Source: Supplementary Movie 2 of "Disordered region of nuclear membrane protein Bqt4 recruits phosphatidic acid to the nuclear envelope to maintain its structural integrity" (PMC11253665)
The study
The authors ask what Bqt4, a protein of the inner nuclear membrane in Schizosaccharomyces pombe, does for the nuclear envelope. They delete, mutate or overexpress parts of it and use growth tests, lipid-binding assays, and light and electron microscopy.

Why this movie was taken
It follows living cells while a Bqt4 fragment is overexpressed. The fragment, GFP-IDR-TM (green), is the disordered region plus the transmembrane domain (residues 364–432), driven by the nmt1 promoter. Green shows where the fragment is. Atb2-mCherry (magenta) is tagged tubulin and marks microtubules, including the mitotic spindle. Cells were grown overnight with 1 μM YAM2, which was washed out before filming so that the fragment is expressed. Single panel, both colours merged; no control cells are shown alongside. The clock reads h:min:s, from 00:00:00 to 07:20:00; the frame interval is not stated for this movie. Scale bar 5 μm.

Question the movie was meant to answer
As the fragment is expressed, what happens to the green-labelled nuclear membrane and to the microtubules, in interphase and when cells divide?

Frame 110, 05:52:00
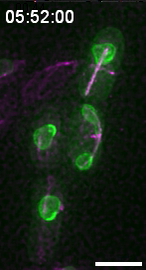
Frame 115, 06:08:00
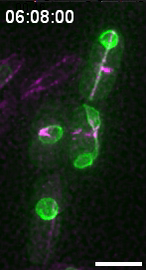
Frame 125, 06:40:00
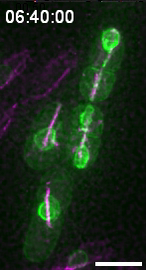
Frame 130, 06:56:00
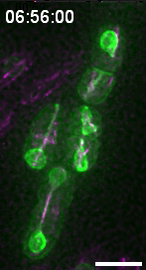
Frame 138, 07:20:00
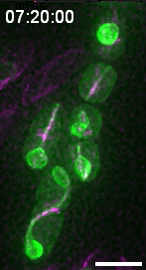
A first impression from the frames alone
One-ended versus two-ended spindle projection predicts the outcome of nuclear division in all four second mitoses. Seen: in the sister (05:36) and the lowest cell (06:40) the spindle projects beyond the main GFP body at both ends, and both cells make two nuclei within about 16 min. In the topmost cell (05:52) and the upper cell of the lower pair (06:40) it projects at one end only while the other end stays inside the compact nucleus, and neither makes a second nucleus. The spindle lengthens in all four. Inference: losing the chromatin or envelope connection at one pole commits all contents to the other pole, whereas early projection at both poles is recoverable. Spindle symmetry, not elongation, may decide the outcome. The sample is only four cells.

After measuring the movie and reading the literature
One-sided spindle tubes accompany failed nuclear division
In two of four second divisions the spindle pushed a thin membrane tube out of only one side of the nucleus and no second nucleus formed, but the "two-sided" spindles of the two successful cells look like ordinary division, and both failing cells had already stalled with a short, broad spindle.

Fission yeast divides its nucleus without dismantling the envelope: a spindle inside the nucleus stretches it into a dumbbell. The question was whether, under the Bqt4 fragment, a spindle poking out at one end predicts failure and at both ends success. The decisive markers, chromatin and spindle poles, are absent from this movie, so cause cannot be tested.

The one-ended half is real in 2 of 4 second mitoses. In the topmost cell one spindle end lies 2.6-3.2 um outside the nuclear body at 5:52; in the upper cell of the lower pair it is 2.2-3.2 um outside at 6:40-6:48, with the other end inside. Neither gains a second nucleus by the end. The shaft carries green well above its flanks, whereas equally bright microtubules in a GFP-poor neighbour show almost none. It is a thin sleeve of nuclear membrane around the spindle.

The two-ended half fails in 2 of 2 successful cells. Their ends extend only 0.05-0.4 um at the middle threshold, and normal first-round mitoses look the same. These look like ordinary anaphases, not a recoverable abnormality. The lowest cell looks lopsided by eye at 6:48 yet has two nuclei one image later, although the contour test gives at most 0.46 um there.

Another difference comes earlier. Both failing cells held a short spindle for 32-40 min, against 8-24 min for the sister and two first-round mitoses, across thresholds and cut-offs. The fourth second mitosis was too dim for that test; by hand it took about 16 min. The failing spindles were also broader, 1.3 against 0.84-0.97 um. A pole or kinetochore fault before anaphase explains this at least as well as symmetry. With two failures among six mitoses, chance gives such a split 1 time in 15.

Movie 1 has centromeres but no tubulin. Of three tube events chosen, one nucleus kept all detected centromeres while its tube pinched into a vesicle; one left two bodies, but no centromere was detected in the lower one, so it is not a clean counterexample; one tube retracted.

The paper already says that the entire chromosome moved to one side or cells were cut, with nuclear membrane extruded along the spindle, citing this movie; Figs 2, 3 and S6 add no spindle data. Lim and colleagues describe one-sided tethers at poorly anchored spindle ends. What is left is the earlier stall, in two cells.

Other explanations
1. First reader's rule: spindle symmetry decides the outcome and two-ended projection is recoverable (about 10%). For: 4 of 4 labels agree. Against: 2 of 4 failing gives a 1 in 6 chance split; two-ended projection is at most about 0.4 um at the middle threshold and like first-round anaphase; loss of the envelope connection is contradicted by the green sheath. Movie 1 event C starts with a thin one-ended tube and leaves two bodies, but no centromere was detected in its lower body, so it is not a clean counterexample and partly fits the rule.

2. Unanchored or missing SPB at the projecting end (about 25%). For: geometry matches cut11-2, msd1 null, mia1 overexpression and laser cutting. Against: untested, no SPB marker; this could also be the fault behind the best explanation.

3. Membrane mechanics: excess or altered membrane favours one tube (about 15%). For: the fragment concentrates in herniated, proliferated membrane; in the Lim model one tether is the global energy minimum. Against: the lowest cell has a strong inner GFP ring yet divides; mean body GFP before mitosis does not separate outcomes (about 122 topmost, 112 sister, 115 upper-lower, 159 lowest).

4. Artefact: bleed-through excluded, repeats accounted for, saturation at most 0.81% of crop pixels. A second projection foreshortened in z is not excluded; z handling was not found in the passages read.

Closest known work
PMC1993828 (Lim 2007; opened in passages): nearest. Same: in abnormal mitosis (cut11-2, msd1 null, mia1 overexpression, laser surgery) one spindle end pushes out a single tether while the other end leaves the envelope undeformed. Different: cause there is a missing or poorly anchored SPB; no Bqt4 fragment. Left as new: only the longer, broader short-spindle stage before the tube, in 2 cells.
PMC11253665 (source paper; opened): one-sided chromosome movement and membrane extrusion along the spindle; no symmetry or timing analysis found.
PMC7619396 (opened in passages): dgk1-delta cells have buckled spindles, unequal daughter nuclei and failed division; no one-ended-tube predictor in passages read.
PMC4813296 (opened, one passage): blocked fatty acid synthase, spindle collapse and missegregation.
PMC2953530 (opened in passages): nuclear fission without spindle microtubules needs functional SPBs.
PMC12090705 (opened in passages): excess envelope in budding yeast; lagging rDNA, not one-ended spindles.

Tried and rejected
Bleed-through as source of shaft green: rejected. GFP level as predictor: means do not separate outcomes. Elongation as predictor: all four elongate. Threshold 65 swallows the tube; late thin spindles are split by the automatic contour. Width profiles are noisy beside bright shells. The automatic timing test failed for the lowest cell and returned no value at the strictest settings for the sister and one first-round cell. Movie 1 event C was first taken as a clean counterexample; withdrawn because its lower body shows no detected centromere. Movie 1 crop D gave no completed division; E showed a tube at about 5:15 that retracted.

